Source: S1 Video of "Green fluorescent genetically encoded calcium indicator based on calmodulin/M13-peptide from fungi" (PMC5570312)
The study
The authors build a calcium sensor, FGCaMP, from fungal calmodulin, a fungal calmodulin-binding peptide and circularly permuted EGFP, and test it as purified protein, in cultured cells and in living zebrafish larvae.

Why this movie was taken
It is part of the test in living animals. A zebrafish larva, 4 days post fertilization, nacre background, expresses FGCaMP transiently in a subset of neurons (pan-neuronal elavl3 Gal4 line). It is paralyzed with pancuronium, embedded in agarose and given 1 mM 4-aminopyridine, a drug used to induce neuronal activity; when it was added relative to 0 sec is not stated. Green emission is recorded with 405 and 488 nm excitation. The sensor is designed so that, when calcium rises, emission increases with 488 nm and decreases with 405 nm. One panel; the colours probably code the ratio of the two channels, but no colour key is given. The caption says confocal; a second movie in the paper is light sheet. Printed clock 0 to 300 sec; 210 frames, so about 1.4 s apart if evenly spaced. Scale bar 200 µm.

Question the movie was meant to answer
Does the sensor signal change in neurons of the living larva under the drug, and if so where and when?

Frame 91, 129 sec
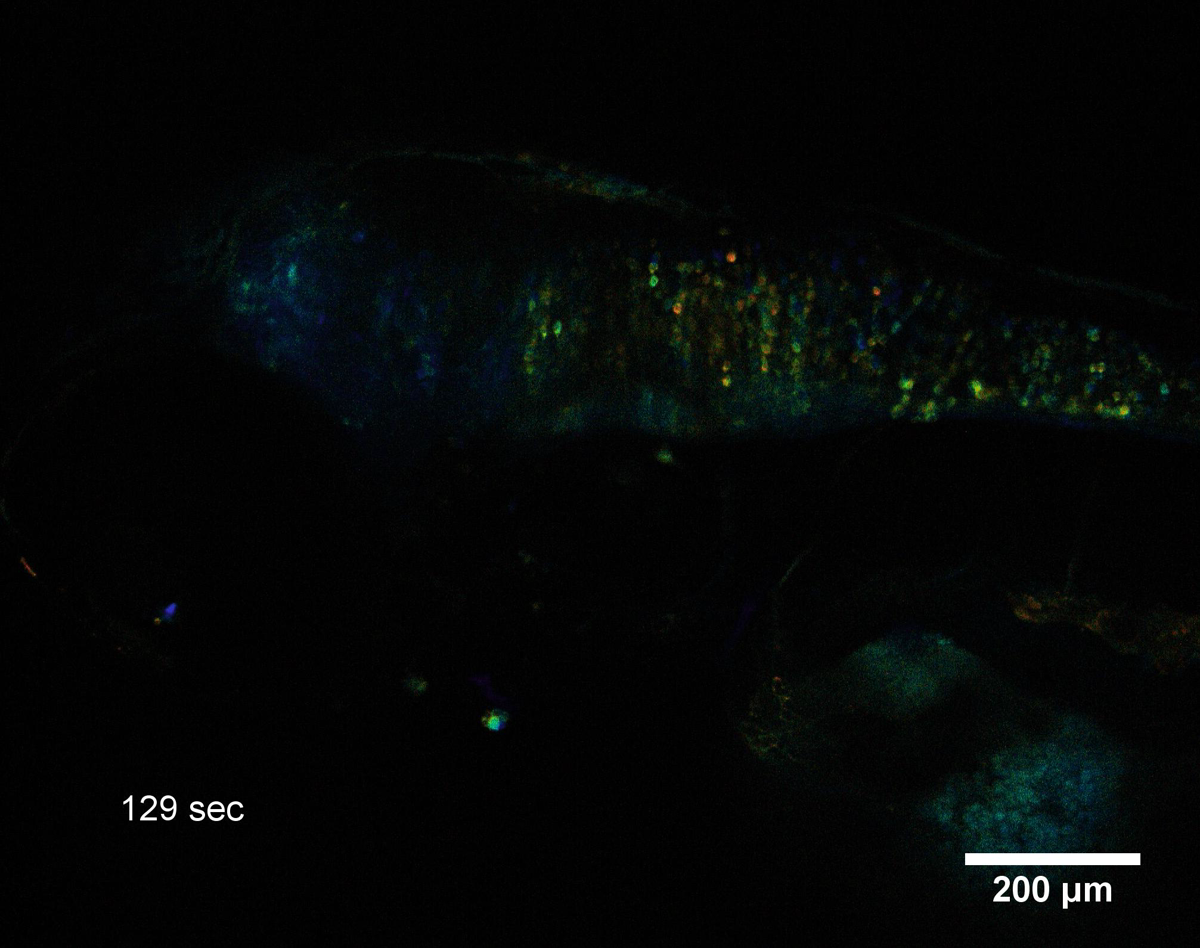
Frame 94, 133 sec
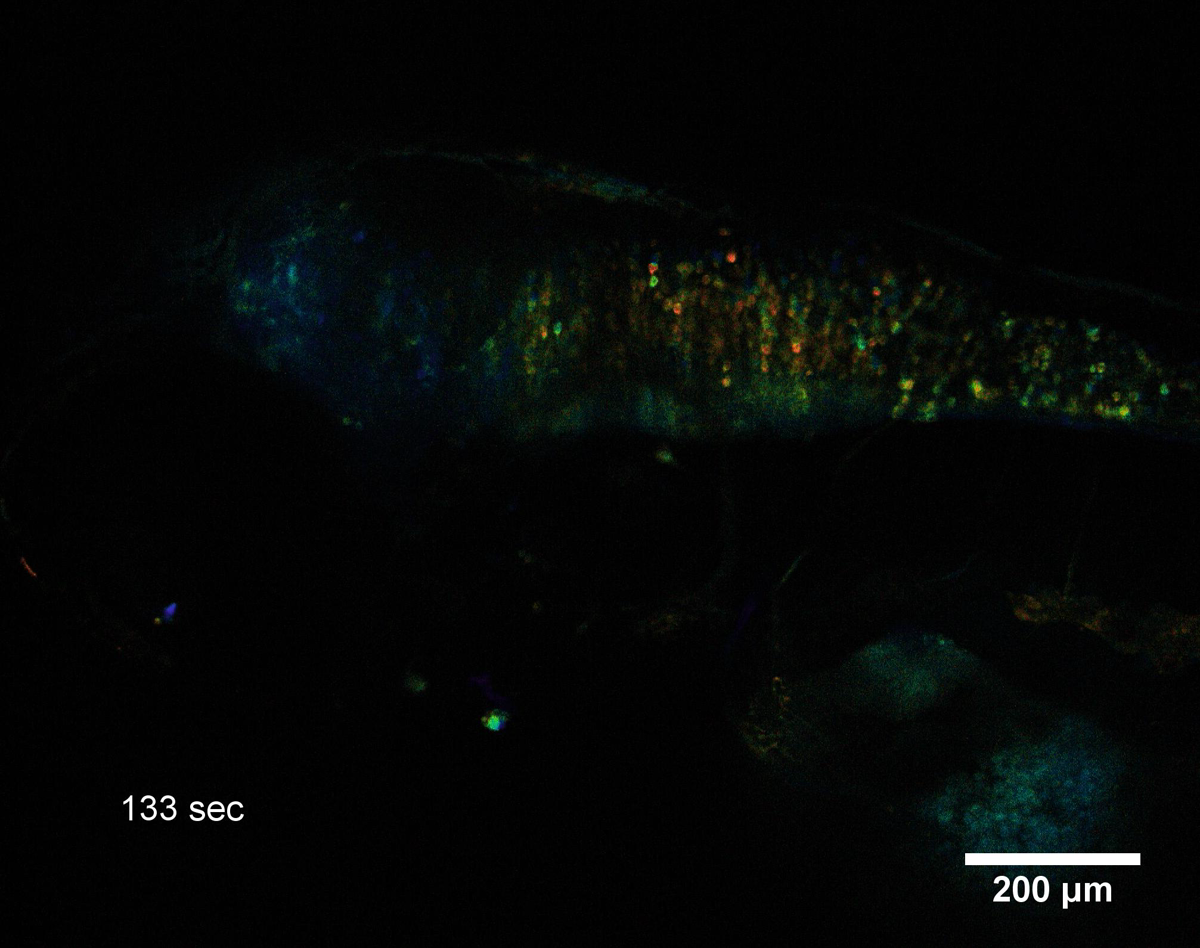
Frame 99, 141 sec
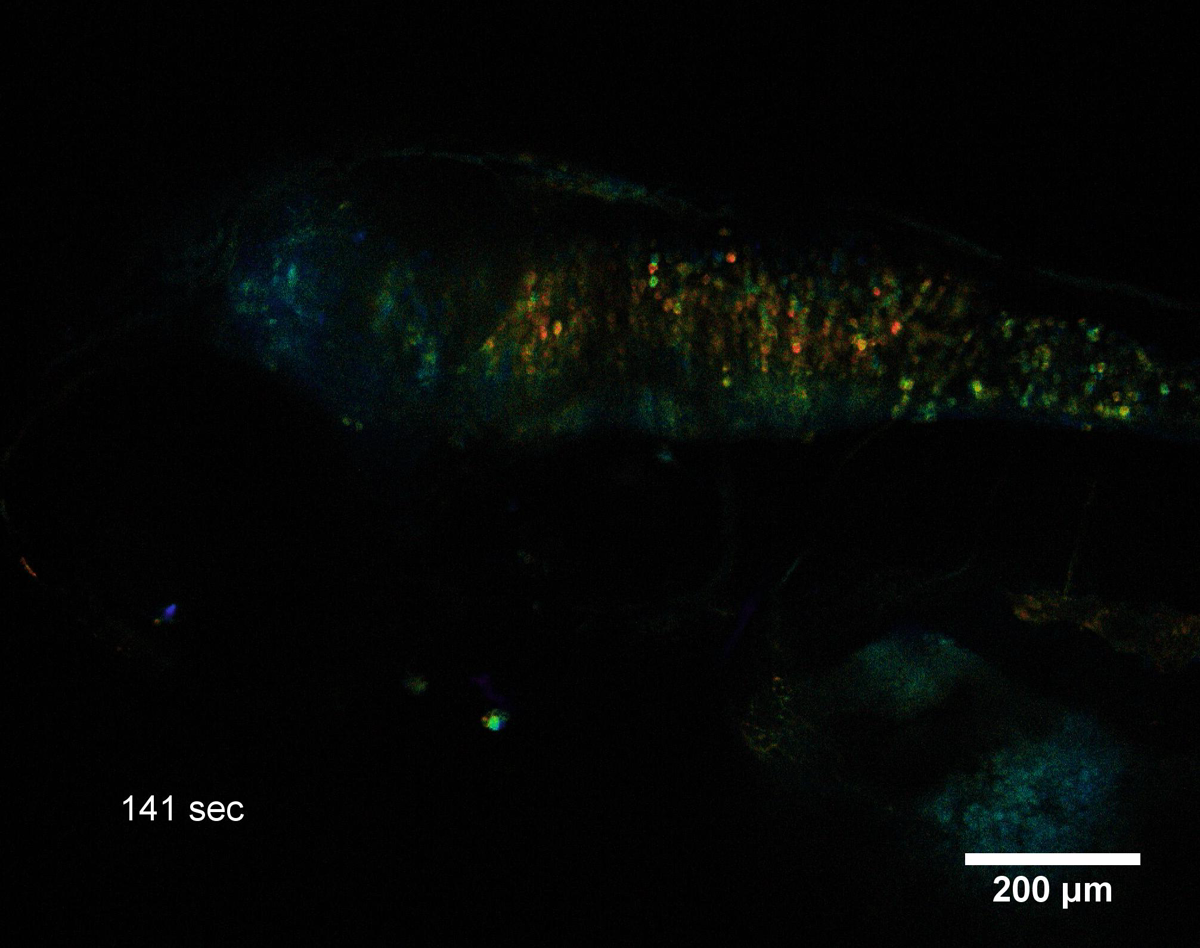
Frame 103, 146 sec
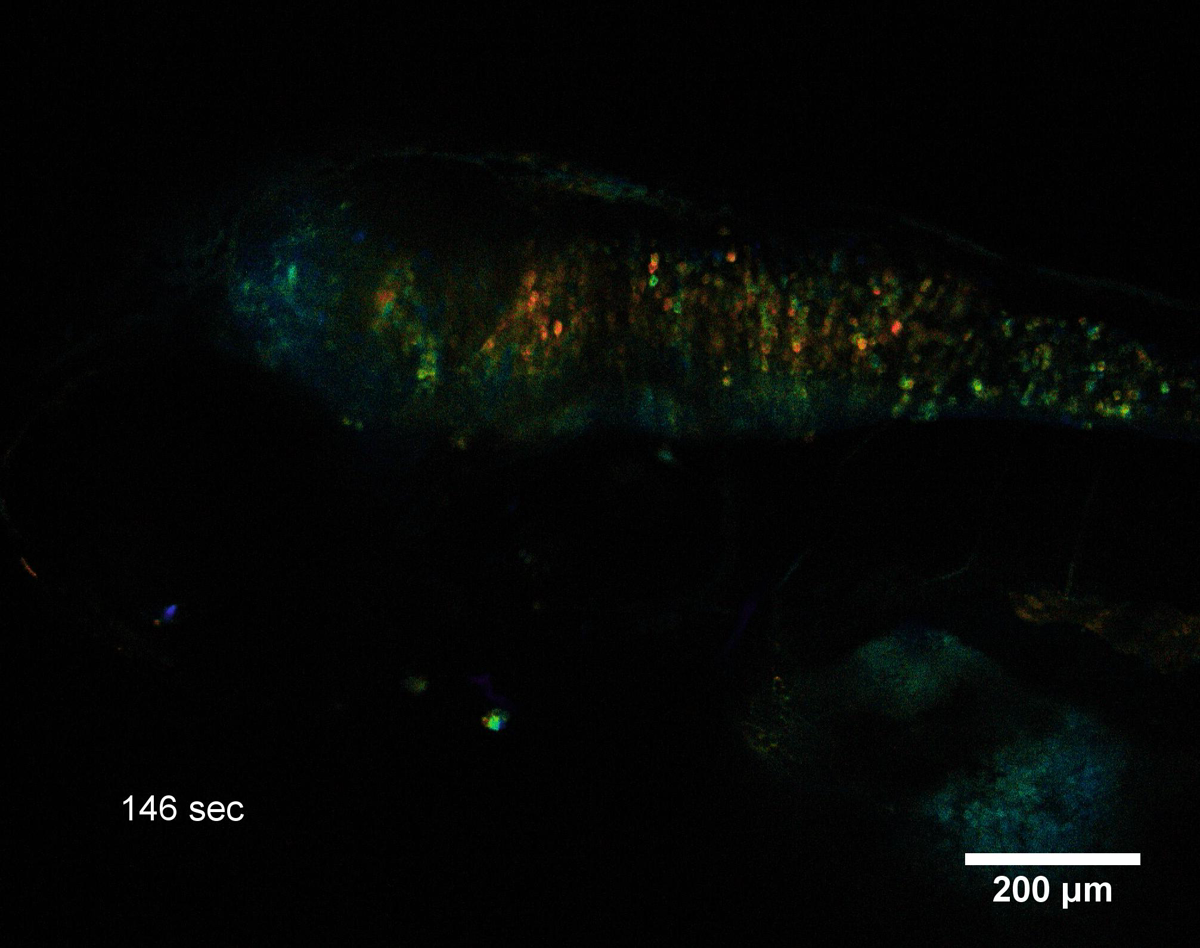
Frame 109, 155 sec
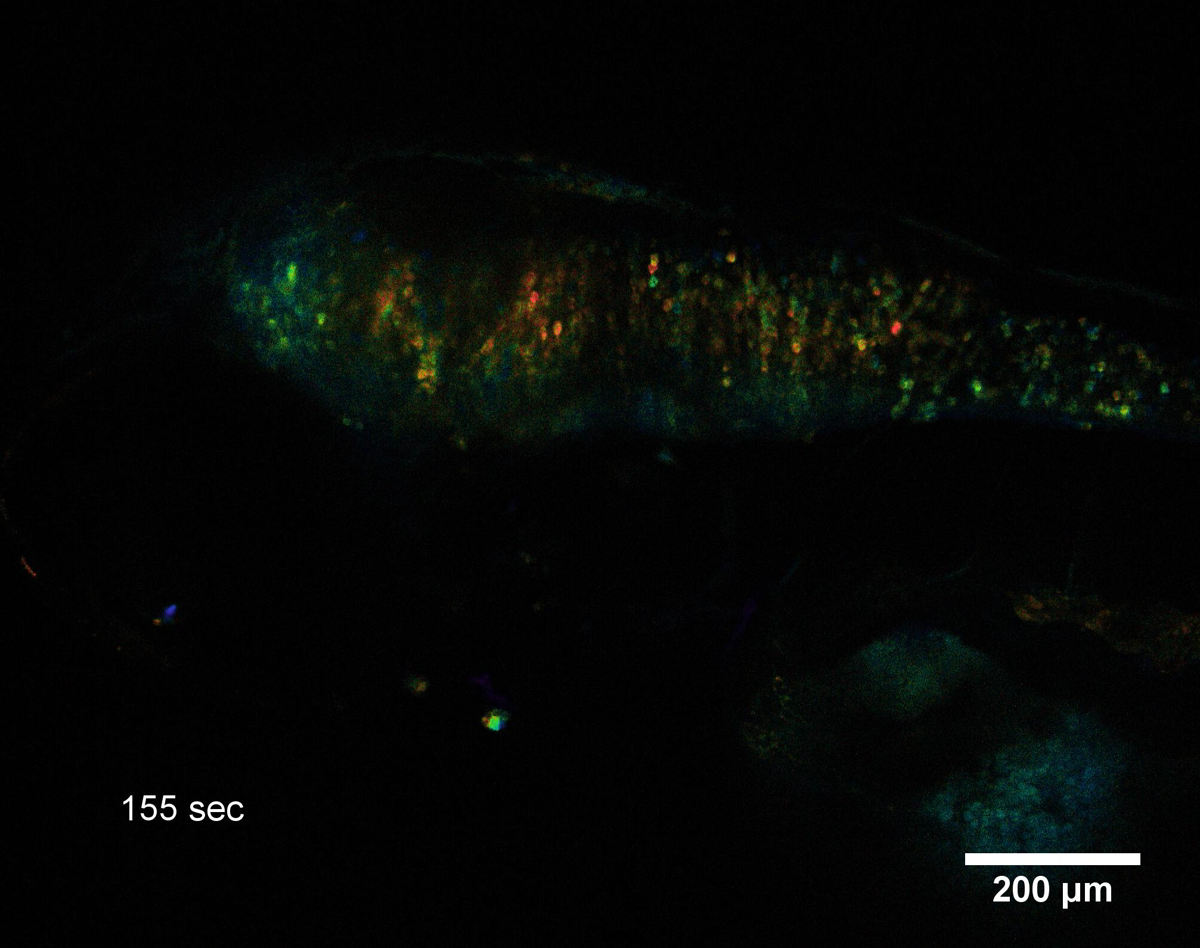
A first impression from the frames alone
A remote pair of cells joins the hindbrain burst well before the tissue around it. Seen: this pair emerges with a raised ratio by about 133-136 sec, roughly 150 µm ahead of the visible forward edge of the burst, while the surrounding brain keeps its low ratio until about 150 sec. The notes do not mention it. Inference: the pair may receive or send long axons to the hindbrain (for example a ventral midbrain or cranial ganglion cell type), so long-range synaptic coupling runs ahead of the slow front. A front carried only by local diffusion would not reach them first. They could instead be firing independently or entering focus.

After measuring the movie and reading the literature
Two cells light up before their neighbours
In one fish larva given a convulsant drug, two adjacent cells at the lower front edge of the labelled brain showed rising calcium about 11 to 17 seconds before the tissue around them, at about the time of the main hindbrain rise, but one event in one fish cannot show whether the hindbrain drove them or they responded to the drug on their own.

What could not be tested comes first. The movie gives no separate 405 and 488 channels, no time of drug addition, no cell identity, and one event in one larva. The cause of the early rise is therefore open.

The early rise itself is seen in both cells of the pair. They sit about 16 µm apart at the lower front edge of the labelled brain, behind the eye, and are visible in place from the first frame, so they do not enter focus. They turn from blue to green and brighten, the direction expected for rising calcium. Half of the rise is reached at about 129-131 s in one cell and 132-135 s in the other, against about 145-146 s in the tissue around them. The front was then about 150-210 µm behind.

How special is this? I measured every cell-sized spot in the same way. In the forward brain 5 of 89 other spots lead their surroundings by at least 11 s, and 1 of 89 by at least 16 s. In the front hindbrain it is 4 of 46, and further back 19 of 141. Early cells thus occur elsewhere, but are uncommon near the pair. Timing is noisy: 14 of 89 forward spots lag by at least 8 s.

The timing evidence cuts both ways. Of the 28 other leaders, 24 rise before 125 s, ahead of the hindbrain's main phase, which suits cells responding to the drug at their own thresholds. The pair also steps about 4 s apart. Against this, 4 of the 5 other forward leaders rise at 134-137 s, close to the pair and soon after the hindbrain spots (median 127.8 s), as a shared long-range drive would give, although the selection rule sets part of that range. On equal terms the pair's first 20% of rise, at 116-119 s, is not earlier than the hindbrain median of 116 s. A previous measure that seemed to show a head start was not like for like and is withdrawn.

I put independent or local drug response at about 0.48 and long-range recruitment at about 0.35; neither mechanism is shown. No axon was resolved in the averaged images, a weak negative.

The second movie lacks these cells and any front. It does hold an early group, 19 of 85 spots, that rises before the main event, mostly in one band.

The paper does not report the pair. Fig 6 and Figures N and O were viewed; the 142 s still in Figure N shows it unlabelled. Cells leading a seizure front are known in mouse slices (PMC6462485). What remains is a small new example in one larva.

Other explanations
(1) Long-range synaptic or axonal recruitment from the hindbrain: about 0.35. For: the steps at 129-135 s fall at or just after the hindbrain main rise, 150-210 µm ahead of the front; 20% rise no earlier than the hindbrain median; 4 of 5 other forward leaders rise at 134-137 s. Against: no process from the pair to the hindbrain resolved (a weak negative in a single plane); 24 of 28 leaders overall rise before the main phase; n = 1 event. (2) Edge or cranial-ganglion neurons with better drug access: a sub-case of the favoured explanation; identity untested. (3) Focus or movement: about 0.03; cells are in place from frame 1 and colour changes with brightness. (4) Colour mixing, compression or an unknown colour table making the lead look larger: about 0.09; ring subtraction keeps it, but 14 of 89 forward spots lag by >=8 s, so single-cell timing is noisy. (5) Any other cause: about 0.05. Separately, the whole wave could be a spreading depolarization or failing preparation instead of a seizure; untested, and it changes the meaning of the front, not the lead.

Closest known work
Nearest opened: PMC6462485 (passages), mouse brain slices in zero magnesium: interneurons are strongly active ahead of the ictal wavefront. Same: some cells lead a front. Different: tissue, drug, identified cell classes. PMC5529444 (passages): 4 dpf elavl3:GCaMP6s larvae, up to 1 mM 4-AP, widespread increases; regional values, no single-cell order in the passages read. PMC6424556 (passages): larvae in PTZ and 4-AP; anterior-to-posterior spread in PTZ, the opposite direction to this movie. PMC5583756 (passages): hindbrain-first calcium wave after cardiac arrest in larvae; same direction, other trigger. PMC7147746 and PMC11913739 seen only as search summaries. Left as new: only the example of two unidentified forward cells leading their surroundings in one 4-AP larva.

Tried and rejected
Fixed hue threshold replaced by half of own change. First registration ran out of memory, redone in a check. 3 SD onset (A 99 s, B 89 s; hindbrain quartiles 93-112 s): not like for like, because only the pair was ring-subtracted; replaced by 20% and 50% of own rise on all spots, which removed the apparent head start. Patch count from a check corrected: 42 patches at >=12 s include the pair itself, with 6 others at x<620 and only 3 at x<480; patches are not verified cells, so the spot counts of a check are used instead. The first reading of S2 as one joint activation was wrong: two rises (frames 23 and 37 of the ratio trace; 19 and 66 of 85 spots). Focus and drift rejected. No process traced. Searches for cell identity did not settle it.

